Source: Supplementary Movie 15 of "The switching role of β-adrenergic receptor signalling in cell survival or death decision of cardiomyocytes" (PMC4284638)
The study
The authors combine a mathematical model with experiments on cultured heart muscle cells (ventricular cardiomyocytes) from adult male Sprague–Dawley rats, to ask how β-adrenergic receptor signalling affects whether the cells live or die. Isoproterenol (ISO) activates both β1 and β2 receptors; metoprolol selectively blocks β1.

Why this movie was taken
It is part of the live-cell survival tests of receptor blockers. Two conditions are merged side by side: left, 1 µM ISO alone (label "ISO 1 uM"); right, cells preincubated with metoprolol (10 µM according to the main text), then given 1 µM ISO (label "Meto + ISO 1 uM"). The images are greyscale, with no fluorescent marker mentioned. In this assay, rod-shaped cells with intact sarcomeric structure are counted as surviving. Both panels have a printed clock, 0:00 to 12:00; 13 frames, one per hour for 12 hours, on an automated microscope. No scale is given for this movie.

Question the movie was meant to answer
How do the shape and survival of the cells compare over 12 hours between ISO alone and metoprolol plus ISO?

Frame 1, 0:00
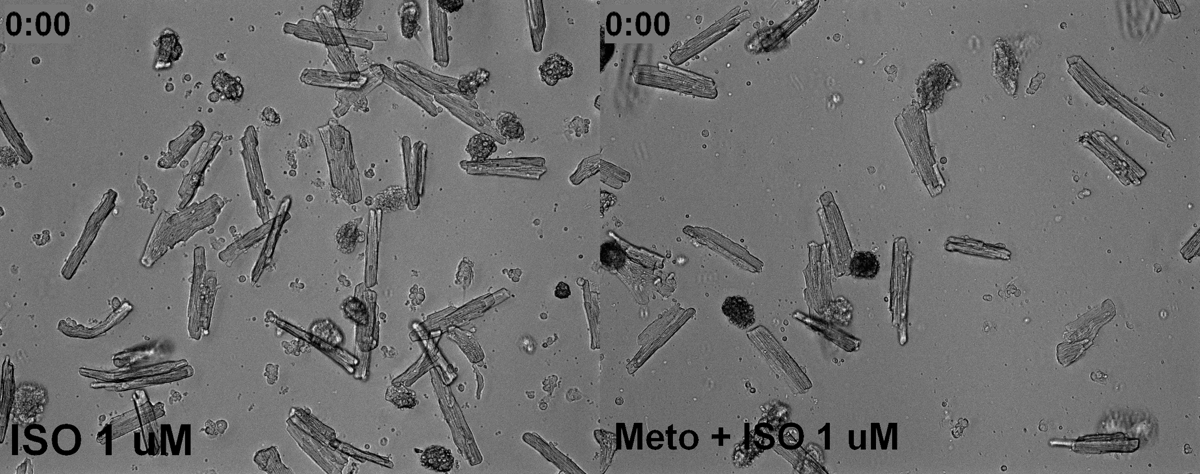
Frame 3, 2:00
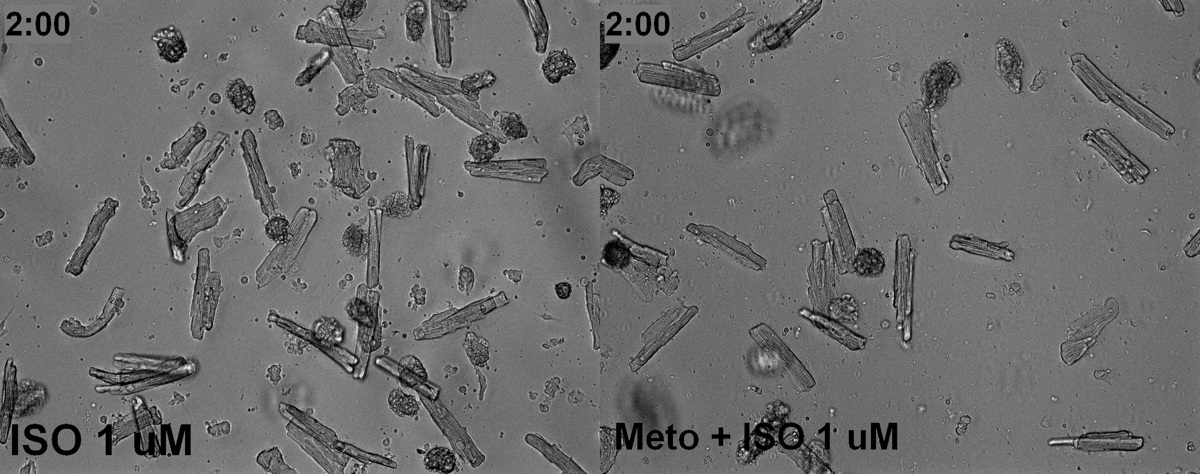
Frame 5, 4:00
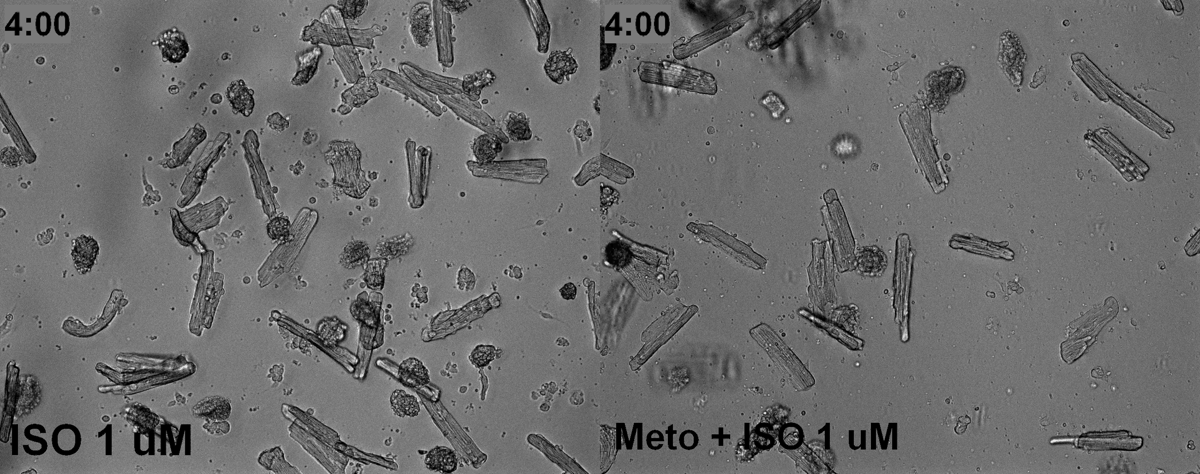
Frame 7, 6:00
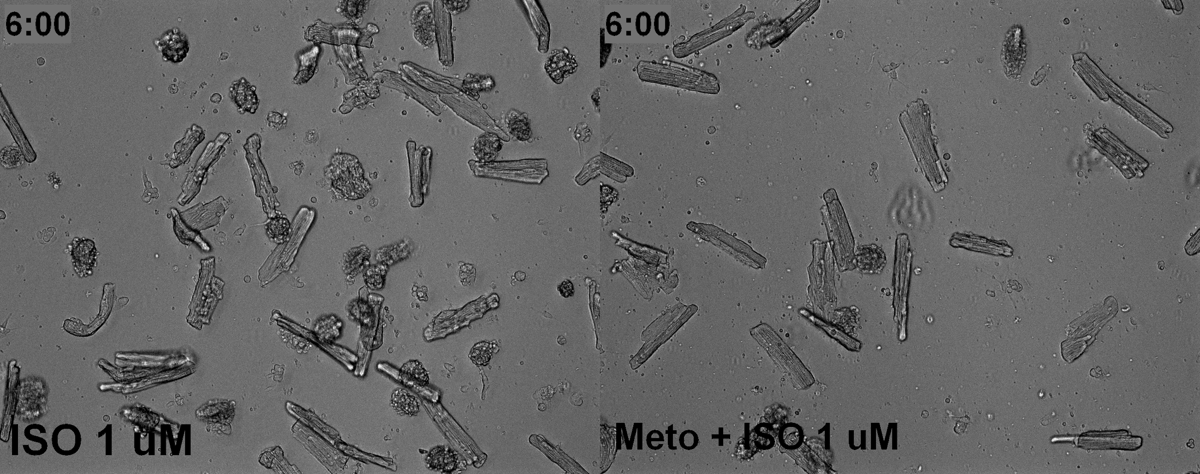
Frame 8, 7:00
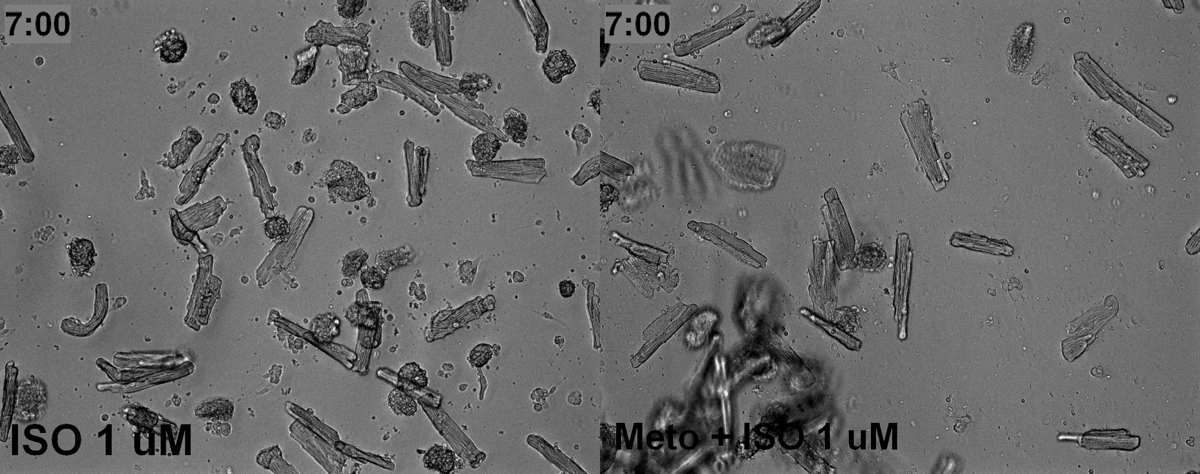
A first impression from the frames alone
Injured myocytes pause in intermediate shortened states before collapsing. Seen: the broad myocyte shortens by 2:00, stays a ragged block near 4:00 and rounds by 6:00. The top upright rod becomes a block by 7:00 and compacts only by 12:00. Other rods go from elongated to crumpled within an hour. Known: low-ATP rigor and Ca2+-driven hypercontracture leave different shapes. Inference: the pause may be a low-ATP rigor state, and the final rounding a separate loss of Ca2+ or membrane control. If so, cells may die by two routes, or by one route at different speeds.

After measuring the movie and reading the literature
Some dying heart cells stall part-way through collapse
Under the heart stimulant isoproterenol, 3 of 12 dying rat heart cells that could be followed shortened, held a half-collapsed shape for about two to four hours and then became compact, while the others collapsed directly or shrank gradually; the movie cannot show why.

What cannot be tested comes first. No movie here reports ATP, calcium or membrane integrity, sarcomeres are not resolved, and the isoproterenol cells were imaged only hourly. The suggestion of a low-ATP rigor state followed by separate membrane or calcium failure therefore stays open.

The stall itself is seen in a minority of cells. Of 12 shape-losing cells that could be followed under isoproterenol, 3 shortened, held and then compacted, 4 went from rod to compact within one hourly step, 4 shortened gradually, and 1 crumpled early and stayed so (by eye, unblinded). The broad cell measured 81, 82 and 79 px at 2:00, 3:00 and 4:00, between larger steps before and after, and was compact by 8:00, not 6:00. The slender rod fell from 78 to 42 px in an hour, held to 5:00 and was a ball by 7:00. The top rod was a block at 7:00-11:00, but its length was read by eye and it lies tilted across other cells. Drift and repeated frames do not explain these holds. Three cells cannot define a class of dwell times.

The full sequence did not recur at 17 hand-picked sites in four other movies. With peroxide, 7 of 7 sites compacted within one or two frames. With ionomycin, 2 of 5 snapped to a block and stayed there, 1 compacted directly, 1 shortened gradually and 1 changed little. Control rods crumpled inward from their ends. The authors' ionomycin close-up shortened smoothly. In the metoprolol panel no attached rod was seen to collapse, so stages cannot be compared.

I first favoured a stall that begins at the cell ends. By eye the broad cell looks that way, but my recheck weakened this: its ends already looked less aligned than its middle before shortening, and the slender block kept no aligned middle. The safest reading is contracture death that proceeds unevenly, cause unknown.

The paper plots survival only (Fig. 7i, Supplementary Fig. 3). Its captions mention disruption and eventual rounding, and a ragged block appears in Fig. 4h. The nearest opened paper, PMC12325465, already covers shortening followed by further shortening and isoprenaline hypercontracture. What is left as new is a small description: three isoproterenol-treated cells with a hold of hours.

Imaging each minute with reporters, with a myosin inhibitor added during the block stage, would settle it.

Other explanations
1. Low-ATP rigor, then Ca2+- or membrane-driven collapse (the reader's idea): about 15%. For: cells shortened in hypoxia can shorten further on reoxygenation; two holds are near half length; the slender block showed no end-versus-middle difference, which does not contradict uniform shortening. Against: blocks also form with ionomycin, a Ca2+ ionophore (2 of 5 sites), though ionomycin may also lower ATP; the broad cell looks patchy. No reporter, so neither side is decisive.

2. One continuous process, with the pause produced by hourly sampling: about 15%. For: the movie 10 cell shortens smoothly from about 207 to about 120 px with no flat step on the way (several frames mis-segmented); 4 of 12 ISO cells shorten gradually. Against: three flat stretches of 2-4 h.

3. Geometry, with cells propped, tilted or overlapping: about 10%. A serious risk for the top rod, which is out of focus and crosses other cells, and for the slender rod, which touches neighbours. It does not fit the isolated broad cell.

4. Imaging artefact: excluded as the main cause. Left-panel drift is under 5 px in total and no consecutive frames are identical (correlation 0.38-0.68). Ionomycin movie 6 has 74 near-identical transitions of 128; these were dropped.

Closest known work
Nearest: PMC12325465 (passages opened), a review of cardiomyocyte hypercontracture. Same: isolated cardiomyocytes already shortened in hypoxia shorten further on reoxygenation; isoprenaline-induced myocyte hypercontracture as a sign of irreversible injury. Differs: imposed ischaemia or preconditioning; no hours-long hold under ISO in the passages read.

PMC13705572 (passages opened): rat myocytes with venom phospholipase; lag, Ca2+ rise, 2-3-fold shortening to near-spherical, membrane loss; timing varies more than two-fold, fast and slow groups. Differs: the lag is at full rod length.

PMC4255825 (passages opened): myocyte rigor contracture during photodamage, contrasted with ATP- and Ca2+-dependent hypercontracture. Differs: no hours-long sequence.

PMC5487341 (passages opened): hypercontracture with uncoupling, death scored separately. Differs: reports that ionomycin did not alter cell shape in its assay.

PMC12872633 (passages opened): time-lapse contracture after CCCP with myosin inhibitors. Differs: one contracture time per cell.

PMC8484475 (abstract opening only): hypercontraction with Ca2+ rise.

Left as new: only a description of 3 ISO-treated cells with a 2-4 h hold.

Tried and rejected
Texture segmentation and Feret length: merged debris and neighbours, dropped. Frame correlation as a general change score: broad cell 0.31-0.85 against controls 0.21-0.93, no separation. Automatic length of the top rod: failed, read by eye. Fibre-alignment index as proof of end-first contracture: recheck with automatic end points and stable rods weakened it; stable rods mostly stay aligned at the ends, but one left-panel rod dips to 0.50-0.58 at one end without collapsing. Movie 10 mask length: several bad frames. Off-centre crops in a check were replaced by re-centred ones. Metoprolol panel: no attached rod seen to collapse, so it gives no comparison of stages.

